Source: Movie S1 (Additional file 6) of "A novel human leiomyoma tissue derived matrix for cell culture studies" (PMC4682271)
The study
The authors prepare Myogel, a gel extracted from human uterine leiomyoma tissue, and compare it with mouse-tumour-derived Matrigel and other matrices in cell culture assays, including adhesion, migration, invasion and 3D culture.

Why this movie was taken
It is the pure collagen condition (rat tail type I, 1.7 mg/ml) of a 3D hanging-drop assay; companion movies show Myogel-collagen and Matrigel-collagen. The cells are HSC-3, a human oral tongue squamous carcinoma line, described as expressing cytoplasmic GFP and the nuclear marker H2B-mCherry; the caption says "nuclear stain". Mimosine was added to synchronise the cell cycle. Left: nuclear signal in grey. Right: the same field with nuclei as coloured regions, apparently the segmentation or tracking output; the colour code is not explained. Methods: 40x objective, z-stacks of 19.8 µm, one every 15 min for 20 h; the file's 97 frames do not match this exactly. No clock or scale bar.

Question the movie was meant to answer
How do individual carcinoma cells move in a 3D collagen matrix, as followed by their nuclei?

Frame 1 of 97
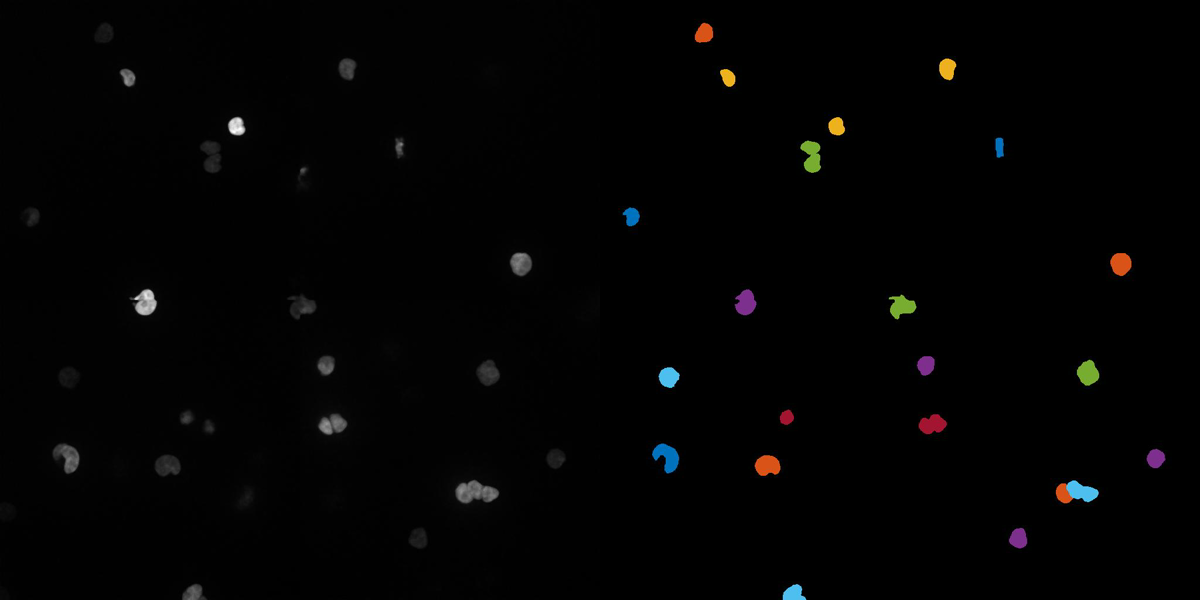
HSC-3 tongue carcinoma cells have been embedded in a type I collagen gel, and the nuclear signal, presumably H2B-mCherry bound into chromatin, shows where each cell is; the fibres themselves are not visible. In other work, carcinoma cells cross such gels by gripping fibres through integrins, pulling with actomyosin, and either squeezing through pores or widening them with the membrane-bound protease MT1-MMP, and the stiff nucleus limits passage (PMC6015082). Nuclear path and shape therefore report both movement and confinement. Pure collagen lacks the laminin-rich basement membrane components of Matrigel and Myogel, so this condition tests migration on fibrillar collagen alone. Mimosine generally holds cells near the G1/S boundary, but one narrow, bright bar in the upper half looks like a metaphase plate, so at least one cell may already be past that block.

The cells are mostly dispersed as singles, with a few touching pairs and one row of about three nuclei, possibly recent sisters or cells embedded together. Most nuclei are round or oval, suggesting little squeezing so far. Some are indented or lobed, but two of these lie on the stitching seams that cross the middle of the field, where nuclear outlines are cut and offset. Brightness differences could reflect reporter level, chromatin compaction or depth. The segmentation merges some touching nuclei, so one region is not always one cell. Motility cannot yet be judged.

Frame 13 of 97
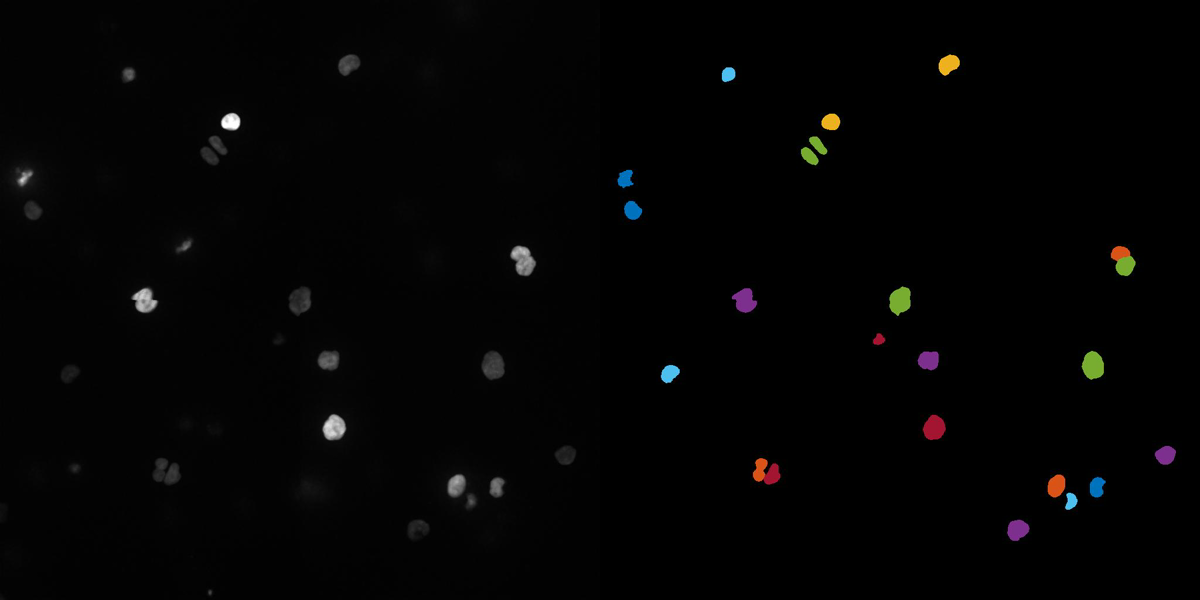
HSC-3 cells are already dividing, so the culture is not being held at G1/S, and cells in interphase deform more than they travel. Over about 3 hours, going by the stated timing, at least four cells separate their chromatin. The bar in the upper half splits into two parallel bodies within one sample. A lower-left nucleus turns granular, compacts and becomes two small nuclei within about half an hour. The single round nucleus at the right roughens, stays condensed for two samples, then separates into two compact bodies that refill as a touching pair. The left-hand crescent condenses into a three-armed figure, as an extra spindle pole would produce, then gives two bright bodies with a fainter mass beside one of them before fading; drift out of the imaged slab or death could explain its loss. A bright bar entering at the left edge, and another near the left-hand bright cell, are probably metaphase plates too.

Most other nuclei stay within about one diameter of where they began while becoming indented or round again, probably because actomyosin tugs on them without net traction, or because the mesh confines them. The row of three loosens, and its two smaller members blur. A dim pair turns around itself without parting, consistent with adhering cells or one binucleate cell. Below the centre, the touching pair alternates between a clefted and a single round outline, so two nuclei probably overlap in depth, or one is deeply folded.

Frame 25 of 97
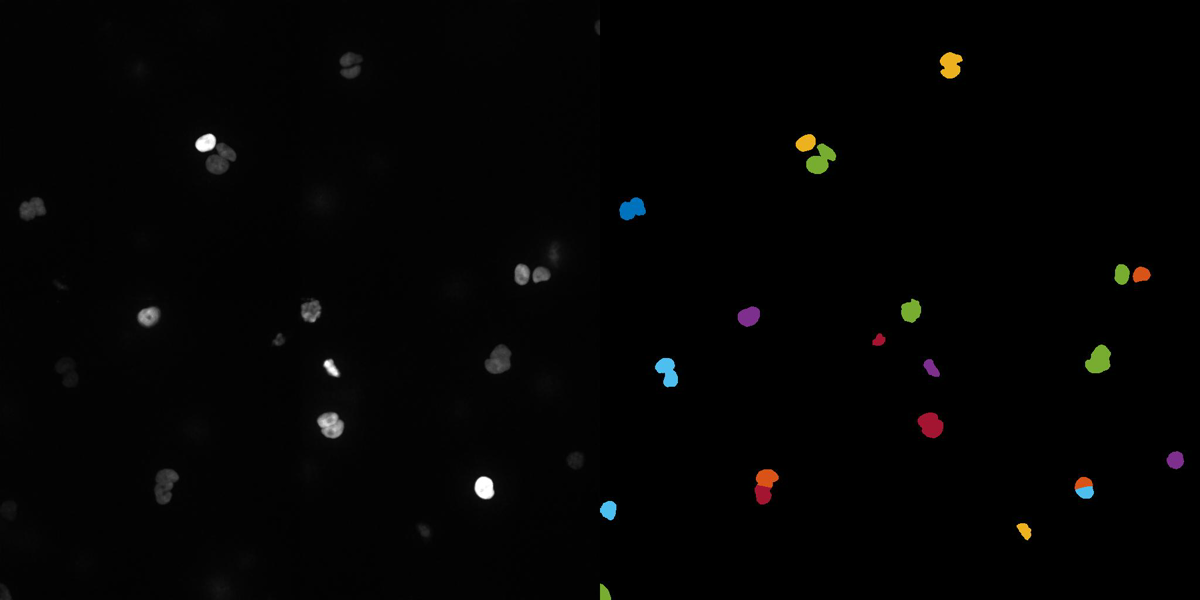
HSC-3 cells keep dividing, so mimosine was perhaps washed out, or its block is incomplete. In the cell nearest the upper border, the nucleus condenses into a thin, bright bar, a metaphase plate seen edge-on, and about half an hour later two small chromatin bodies lie on opposite sides of that plane, as spindle-driven separation would produce. They then enlarge as a close, dim pair as chromatin decondenses. The cell near the left edge stays granular and condensed for about an hour before it too becomes two compact bodies. A dim cell below it turns granular at the same time, then shows two parallel bars within one step, and these fill out into a touching pair of dim nuclei. A central nucleus has just passed from bright clumps to a rod, as a prometaphase cell aligning its chromosomes would. The nucleus above it has become coarsely granular, perhaps entering mitosis.

Migration remains modest. The bright cell beside the dim pair moves about a nuclear diameter or more and ends against it, while most other nuclei change shape in place. The notched outline and thin sliver of the left-hand bright nucleus lie on an image seam, so they do not show squeezing. One lower-right nucleus carries two labels, so those tracks overcount cells.

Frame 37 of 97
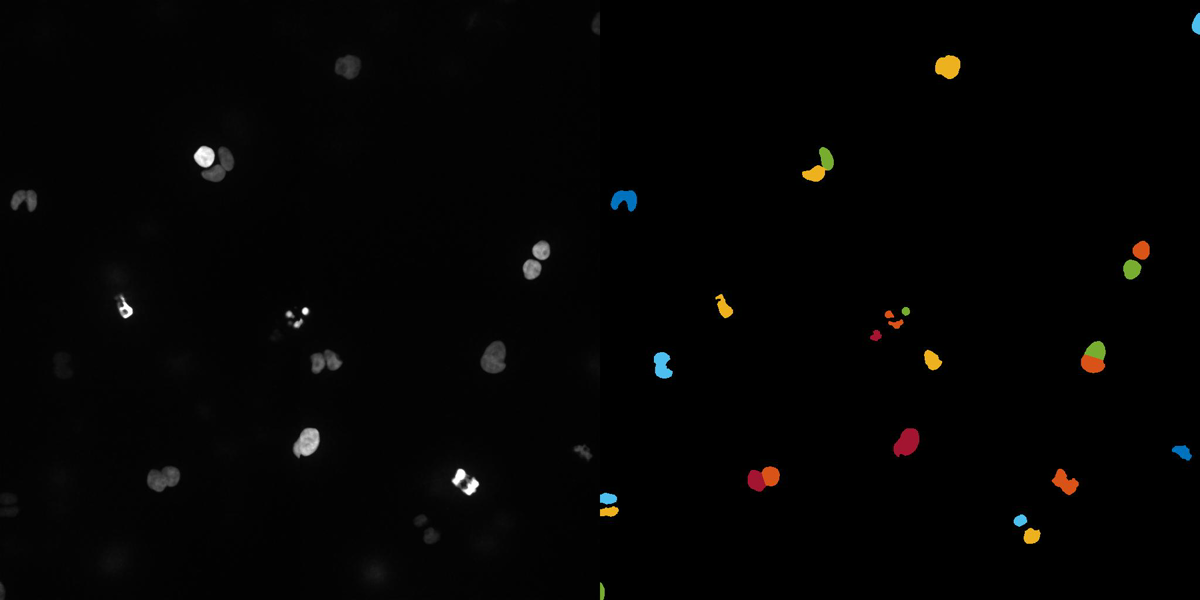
The HSC-3 population is both dividing and losing cells, while net migration stays small with one exception. The central rod was a metaphase plate: its chromatids part within one step, and two dimmer nuclei persist side by side. The dim cell near the lower border goes from granular to compact, then to two small separating bodies. Below the lower-left pair, a faint bar splits into two parallel bars about a nuclear diameter apart before leaving the slab, and the cell at the lower left edge becomes two parallel bars.

The exception is a condensed chromatin mass beside the right-hand pair. Over about an hour what appears to be the same mass moves some five nuclear diameters while narrowing into a plate, then separates into two. Its neighbours barely move, so bulk flow is unlikely; a rounded, weakly attached cell could be carried or pushed.

Beside the central pair, the granular nucleus stays condensed for about two hours without a clear plate, then breaks into compact, bright bodies. This fits death during or after a failed mitosis, with apoptotic karyorrhexis, although image seams cut this nucleus. The very bright lower-right nucleus stays round, then condenses into two irregular, linked clumps, probably early anaphase. The left-hand cell's bright, ring-like chromatin could be mitotic or dying.

The right-hand pair reorients without separating. The upper daughters now look like one lobed nucleus, so overlap or failed cytokinesis remains possible.

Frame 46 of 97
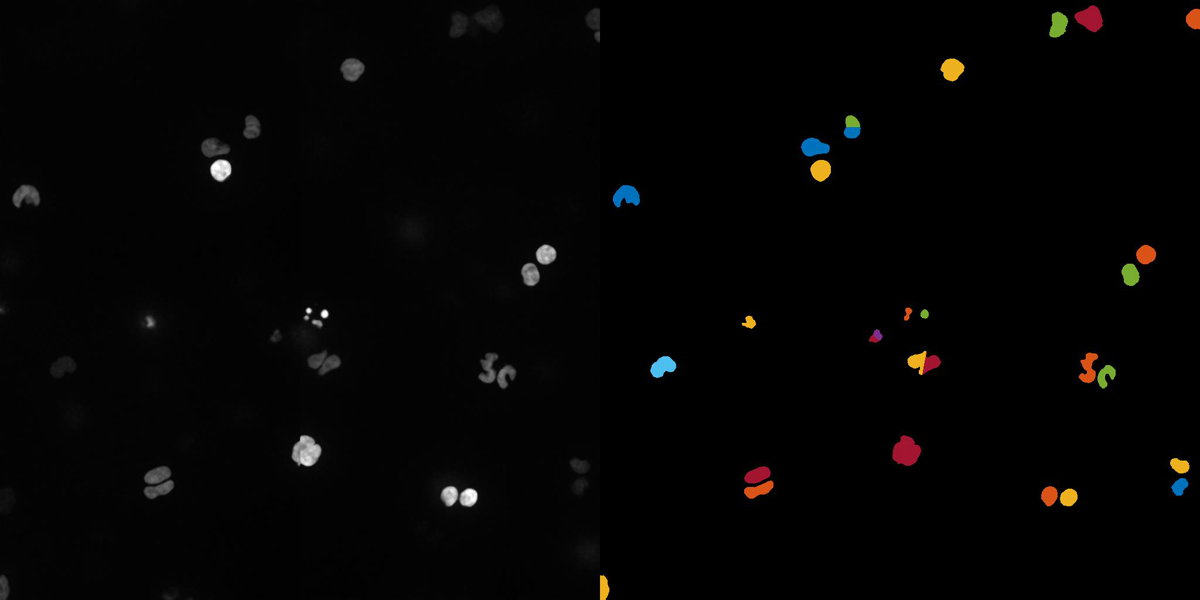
Over about two hours, HSC-3 cells keep dividing, but most daughters stay close together, so proliferation outpaces dispersal here. The very bright lower-right cell was in mitosis: its linked chromatin clumps part and round into two nuclei that turn around each other without moving away. A dim right-edge cell also condenses and becomes two bodies.

The double-labelled cell to the upper right divides abnormally. Its large nucleus is first split by a straight cleft, as two apposed nuclei or one deep fold would appear; both halves turn granular together and align as a single three-armed plate. Fifteen minutes later the chromatin lies in three masses, and then in two curved, lobed nuclei. A three-armed plate points to a spindle with an extra pole. In human lines made binucleate by blocking cytokinesis, many cells enter such multipolar mitoses (PMC11287020), and extra poles often coalesce before anaphase (PMC2719800); a late coalescence, or two masses enclosed in one nucleus, could explain why three groups yield only two nuclei.

The left-hand cell's bright chromatin shrinks to a faint remnant without producing daughters, which favours death, although drifting out of the imaged slab could contribute. The central fragments persist as compact bodies, supporting apoptosis.

The clearest migration is in the upper-left trio: the dim pair separates late and quickly, one nucleus moving more than a diameter away, while the bright cell shifts to the other side of its remaining neighbour. Adhesion there is evidently reversible.

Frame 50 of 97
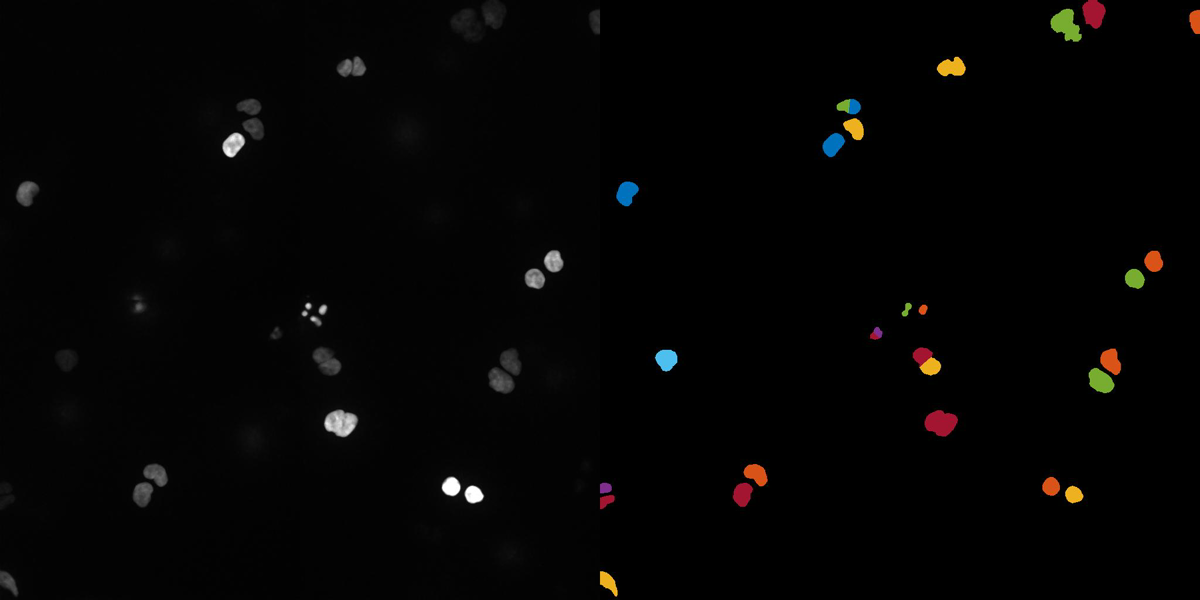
HSC-3 cells now show a clear local translocation and the aftermath of the abnormal division. Below the central pair, what looked like one large nucleus resolves into two apposed ovals that shift together by about two typical nuclear diameters in roughly an hour. The thin tail it seems to trail lies on an image seam that cuts and repeats outlines, so it does not show squeezing through collagen; the shared movement does suggest that the two nuclei belong to adhering cells or to one cell. The upper-left trio also advances: the middle cell crosses to its former partner and the bright cell follows. The tracking swaps the labels of those two, so raw tracks would misstate their paths.

In the cell to the right, the curved chromatin masses fill out into only two smooth, dimmer nuclei, which differ in size and shape from frame to frame and stay in contact. The three-armed plate therefore ended with two nuclei, and the nuclear signal cannot show whether the cytoplasm divided. In colorectal cancer lines, about half of the cells that segregated chromosomes to more than two poles failed cytokinesis (PMC2719800).

The central and lower-left daughter pairs rotate without separating, consistent with persistent adhesion or binucleate cells. The upper daughters' cleft reappears, again consistent with two nuclei under one label. The left-hand remnant briefly sharpens, probably through a change in depth; its split into two specks falls on the seam and is not evidence of fragmentation.

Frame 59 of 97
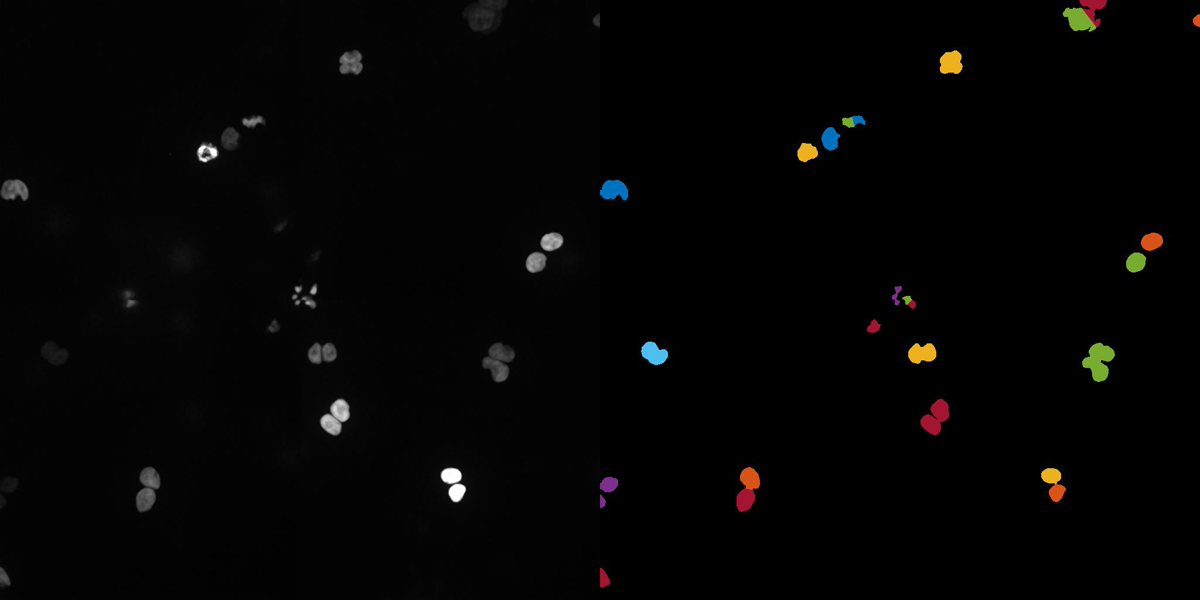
Two HSC-3 cells in the upper-left trio enter mitosis. The bright nucleus stays smooth, then within one sample compacts into an intense ring, while the dim nucleus at the other end goes from notched to granular to a ragged bar in about half an hour. These fit a prometaphase or metaphase ring seen end-on and a metaphase plate seen edge-on, though the earlier left-hand ring ended in apparent death. Before this, the bright cell slips past its dim neighbour, overlaps it and returns to the far side, showing continued mobility despite contact. The tracking swaps their labels again at the overlap.

The two nuclei below the central pair stay distinct and turn against each other without visible chromatin condensation, so they are two apposed nuclei in interphase, in one cell or two.

Other pairs mostly rotate in place; the very bright daughters end at about a right angle to their starting axis but remain together. The upper daughters become four-lobed, probably through nuclear indentation. The central fragments persist without re-forming nuclei, supporting apoptosis.

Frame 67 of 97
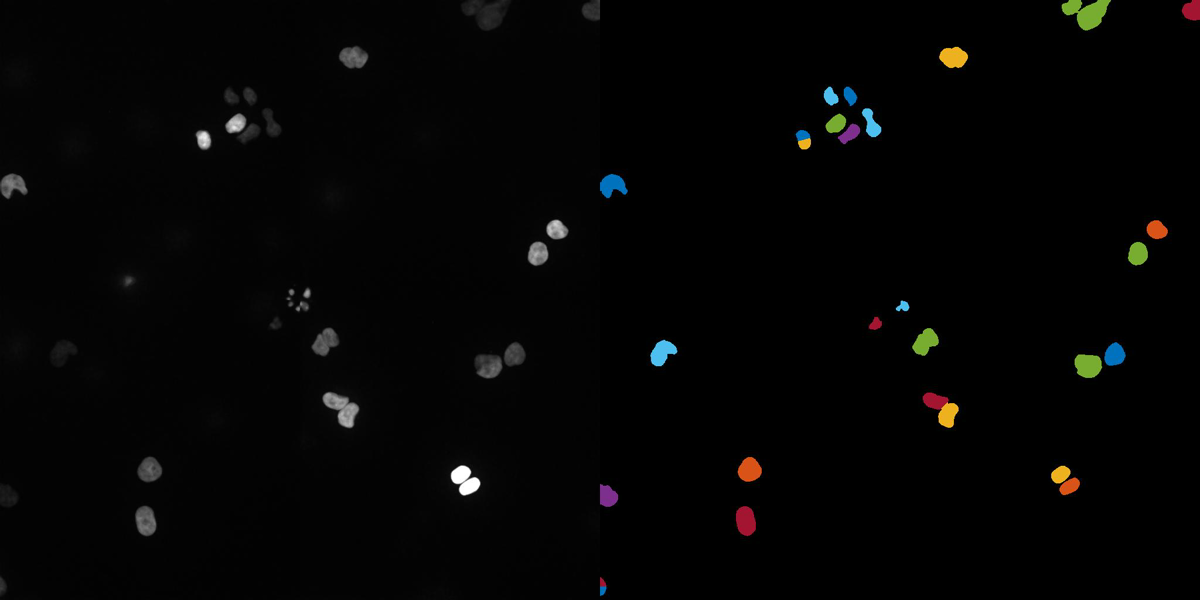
All three HSC-3 cells of the upper-left trio divide within about an hour and a quarter, one after another. The dim cell at the far end goes first, its plate giving two separated bars within one step. The middle nucleus then turns granular and forms its own plate while the first daughters are already rounding. The bright chromatin forms a plate that persists for about 45 minutes, and it and the middle cell's chromatin have both separated by the same sample. The result is two bright and four dim nuclei, the count expected from three bipolar divisions, which supports reading the bright ring as mitotic. The dim cells may be sisters with matched cycles; shared mimosine release is possible, but other cells divided hours earlier. Late on, the bright daughters lie up to about two nuclear diameters apart, one of them among the dim daughters. One dim nucleus is dumbbell-shaped, perhaps squeezed or a pair still close together.

The lower-left pair parts within about half an hour and stays separated by nearly two diameters, so these are probably separate cells rather than one binucleate cell, as I had allowed. The very bright and central pairs still mostly pivot in place. The left-hand remnant sharpens briefly to a compact speck without re-forming a nucleus, again favouring death.

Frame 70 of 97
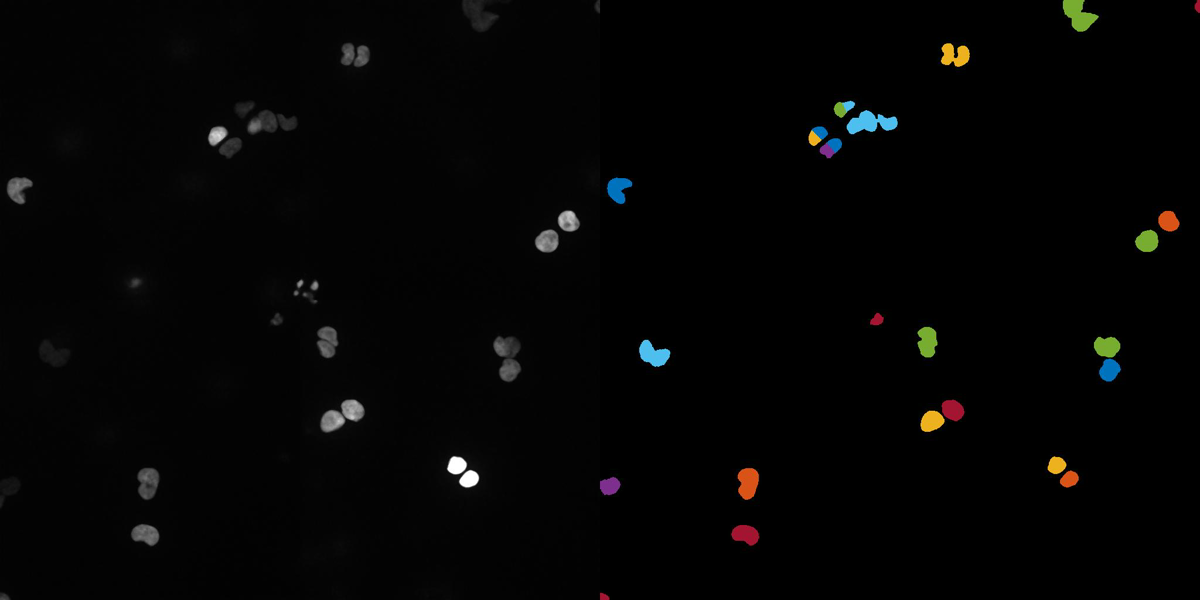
The HSC-3 cells spend this interval, about 45 minutes, turning rather than travelling. The right-hand pair, left by the abnormal division, shows it best: its larger, notched nucleus circles the smaller one through roughly three-quarters of a turn, about a quarter-turn per 15-minute sample, apparently always in the same direction. Such rotation probably needs coordinated actomyosin or microtubule-motor forces, whether in two adhering cells or one binucleate cell. The dim crescent at the left also reverses its opening; it lies where a dim cell was seen to divide hours earlier, so it is probably its two daughters overlapping as they turn, not a solitary nucleus. The nuclei below the central pair turn the other way and round into two distinct ovals.

The very bright daughters briefly overlap and reappear, probably tilting in depth. The upper-left daughters rearrange into a tighter group, the outlying bright nucleus rejoining it and its sister dimming as it overlaps a dim neighbour. The dumbbell becomes one curved nucleus, favouring deformation over a pair. There, one tracking label now spans several nuclei, while the lower-left cells stay apart.

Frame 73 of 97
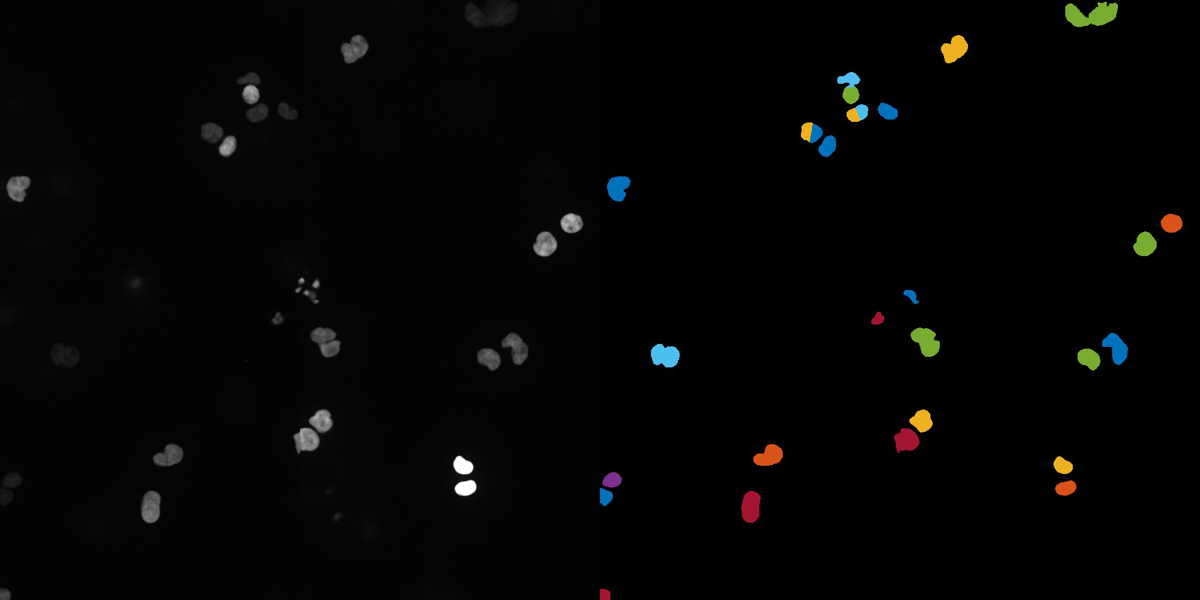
Several HSC-3 cells now travel rather than only turn, over about 45 minutes by the stated timing. The nucleus pair below the central pair shifts together by roughly one nuclear diameter. Its leading nucleus seems to carry a pointed tip, but that tip lies on an image seam and does not report pulling or denting. Its two labels swap late, so the tracks would misstate the paths. The separated lower-left cells move the same way one after the other: the upper goes first, and the lower catches up late, elongating along its path. Perhaps it follows aligned fibres or a loosened track, but collagen is not visible.

The upper-left cluster spreads into six distinct nuclei, two bright and four dim, which supports three bipolar divisions and shows that the dimmed bright daughter had been overlapped. That daughter advances with a dim neighbour, while its sister makes about a half-turn around another. The central pair still pivots in place, and no new mitosis is evident.

